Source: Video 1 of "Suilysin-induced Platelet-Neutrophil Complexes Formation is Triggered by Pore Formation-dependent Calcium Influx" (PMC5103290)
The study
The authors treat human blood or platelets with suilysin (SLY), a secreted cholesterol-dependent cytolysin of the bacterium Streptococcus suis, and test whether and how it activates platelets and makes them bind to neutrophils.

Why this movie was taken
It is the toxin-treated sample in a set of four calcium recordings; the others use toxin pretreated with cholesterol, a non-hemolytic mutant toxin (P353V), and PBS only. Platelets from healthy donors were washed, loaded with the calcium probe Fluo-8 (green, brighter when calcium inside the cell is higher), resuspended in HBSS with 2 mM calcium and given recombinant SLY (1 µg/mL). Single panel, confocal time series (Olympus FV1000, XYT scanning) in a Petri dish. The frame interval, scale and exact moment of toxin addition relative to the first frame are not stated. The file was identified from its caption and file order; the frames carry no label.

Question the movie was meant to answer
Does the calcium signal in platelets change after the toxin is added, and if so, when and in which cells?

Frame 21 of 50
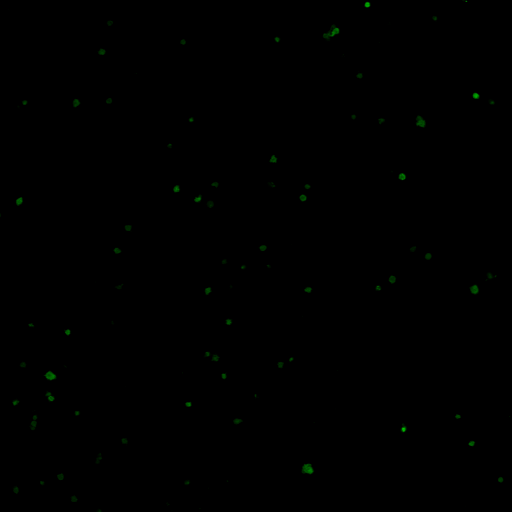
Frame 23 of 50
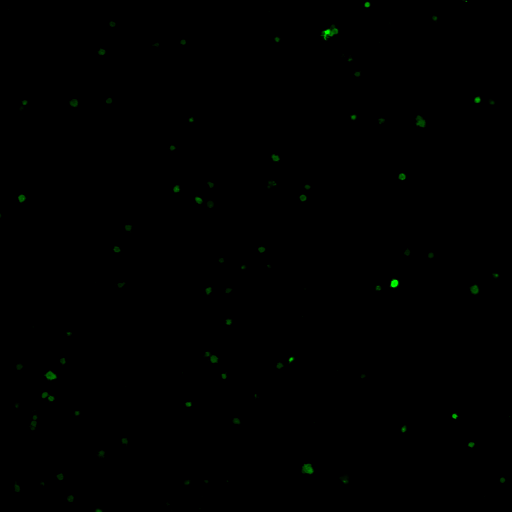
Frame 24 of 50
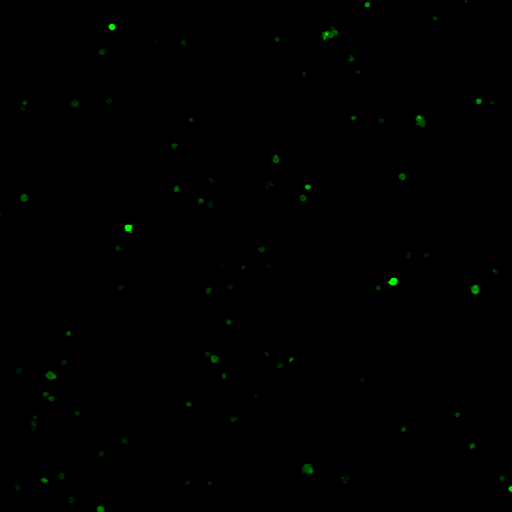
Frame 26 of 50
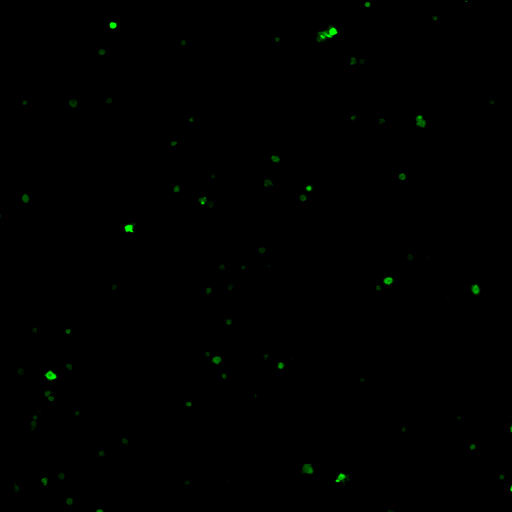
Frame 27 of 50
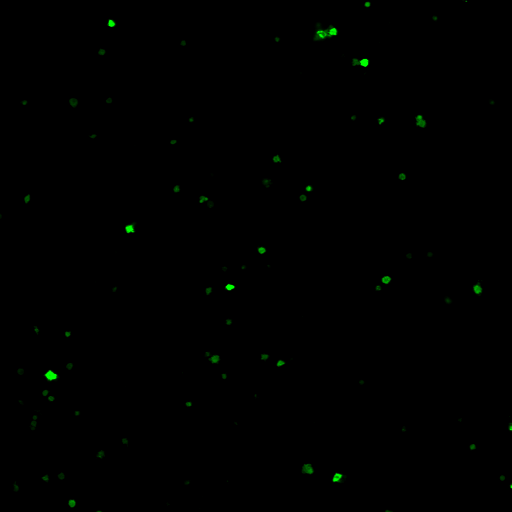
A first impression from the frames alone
Calcium rises in two stages, with a stable intermediate plateau before the full flood. Seen: the cell steps up modestly around frames 19-20 and becomes angular. It holds a plateau through frame 24, then climbs to intense signal at frames 26-27 and stays high until about frame 31. Most other responders jump in one frame. Inference: the plateau could be a small number of pores or partial rings balanced by the pumps, with further pore assembly causing the flood. It could equally be ordinary receptor or surface activation (store release and store-operated entry) followed later by pores. The early shape change gives some support to the activation reading. Either way, this cell may separate a signalling phase from a lytic phase that single-step cells hide.

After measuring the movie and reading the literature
One platelet brightens in two calcium steps
One platelet exposed to a bacterial toxin rose to a steady moderate calcium signal for about 20 seconds, then flooded and lost its signal; the first step resembles what platelets also do on the dish without active toxin, so it was probably ordinary activation followed by toxin damage.

The cause of either step cannot be tested here: there is no impermeant dye, calcium-free sample, entry blocker or marked addition time. What can be tested is whether the two steps are there, and which of them needs active toxin.

They are there. One anchored, dim platelet at the lower left of the toxin movie rises over three frames to 2.4 times its earlier level, holds for six frames (f20-25) with 1.5% variation, then floods into saturation at f26-27. Both halves of its original outline rise together, so a neighbour landing beside it cannot be the whole signal; three anchored cells simply bleach through the same frames. From f32 the signal drains below its start, leaving bright grains, which suggests dye escape (inference). Among 115 tracks this is the only clear case; one other cell does something similar with a more gradual first rise. Most responders go straight from rest to flood, so an intermediate stage is not a general rule.

The first step does not require active toxin. The PBS, mutant and cholesterol movies contain 24 abrupt rises, and 9 of these then hold flat for five frames. The second step does look toxic: eight frames after their peaks 30 of 30 measurable toxin responders keep at most 26% of the signal at their site, against 55-91% in 16 of 16 controls. The plateau itself shows no such loss. The likeliest reading is therefore surface-type activation followed by permeabilisation (about 0.6).

Several results weaken this. The cell widened by about 11% before its calcium rose, as many PBS responders do (9 of 13, against 1 of 25 toxin responders), but 2 of 16 unresponsive cells widened more. The rise begins at f18, just before the arrow in Figure 4A, but that arrow is undefined and a burst of motion at f12 could be an earlier addition. No control cell follows a flat hold with an abrupt second rise. Partial pores therefore stay possible (about 0.17).

The paper describes rapid influx, with pore influx before signalling (Figs 3, 4 and 7), and no two-stage response. Figure 4A does plot low-then-high traces, none of which I could match to this cell. The nearest paper opened describes activation followed by an all-or-none larger calcium signal in agonist-treated platelets; what remains new is one such sequence under a toxin, ending in signal loss.

A useful side result: the PBS movie has 17 abrupt rises, although the text says PBS induced no influx. Within these four movies, brightening followed by rapid loss separates toxin from control; brightening alone does not.

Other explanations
1. Few or partial pores balanced by pumps, then more pores: about 0.17. For: suilysin assembles stepwise on membranes (abstract); toxin may be present from f12. Against: no signal loss in 20 s; similar holds in 9 of 24 control tracks. Dye-tight or transient small pores are untested.
2. Activation leading to a procoagulant 'supramaximal' calcium signal, toxin only indirect: about 0.14. For: published two-level model. Against: 0 of 16 measurable control cells collapse. No mitochondrial or phosphatidylserine marker, so untested.
3. A second, dim platelet joins the first: about 0.06. For: the brightest part is the new lower-right lobe; a dim lower disc remains at f35-38. Against: original footprint rises 2.4x; no arriving object seen on that side.
4. Focus, geometry or display artefact: about 0.03. Against: steady anchored neighbours, plateau CV 1.5%. Cell thickness or height change cannot be excluded as part of step 1, since the probe is not ratiometric.

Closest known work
Nearest opened: PMC8608364 (passages). Same: activation calcium signal, then in some platelets an all-or-none much higher one. Differs: agonists, no toxin. Left as new: one toxin-treated platelet with a flat intermediate level, then a flood ending in signal loss.
PMC11209487 (passages): pneumolysin takes single microglia to a calcium plateau that falls or persists. Same: plateau with a related toxin. Differs: glia, no plateau-then-flood described in the passages read.
PMC5065993 (passages): same group, suilysin calcium influx in platelets by plate reader; no single cells.
PMC8997422 (passages): review arguing pneumolysin kills rather than activates platelets; no single-cell calcium steps in passages read.
PMC4381977, PMC9457685 (not opened): suilysin / perfringolysin assembly, not cells. PMC7281675 (not opened): platelet spreading.
Eight searches found no two-step sequence in a toxin-treated platelet; they cover titles and abstracts only.

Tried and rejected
Global focus or laser step: rejected. Neighbour merging as sole cause: rejected by fixed-footprint and half-cell traces. Continuous ramp: rejected for the plateau, though step 1 takes three frames. 'Spreading came first' as strong evidence: weakened, since 2 of 16 non-responders grew more. My earlier count of '2 of 31' was corrected: the second cell is not in the 31-cell list. My hand-picked ten control cells (all keep 59-88% of peak, two over fewer than ten frames) were replaced by a count over all measurable tracks.
Not counted as plateaus: y33 x325 (growing aggregate), y354 x211 (moving), y120 x380 (multi-lobed); y39 x277 and y267 x243 have an early rise that decays, then a later rise.
The plateau detector finds the visible target, so it works, but is strict; its one PBS hit is a dim pre-rise (1.75x) before the main jump.

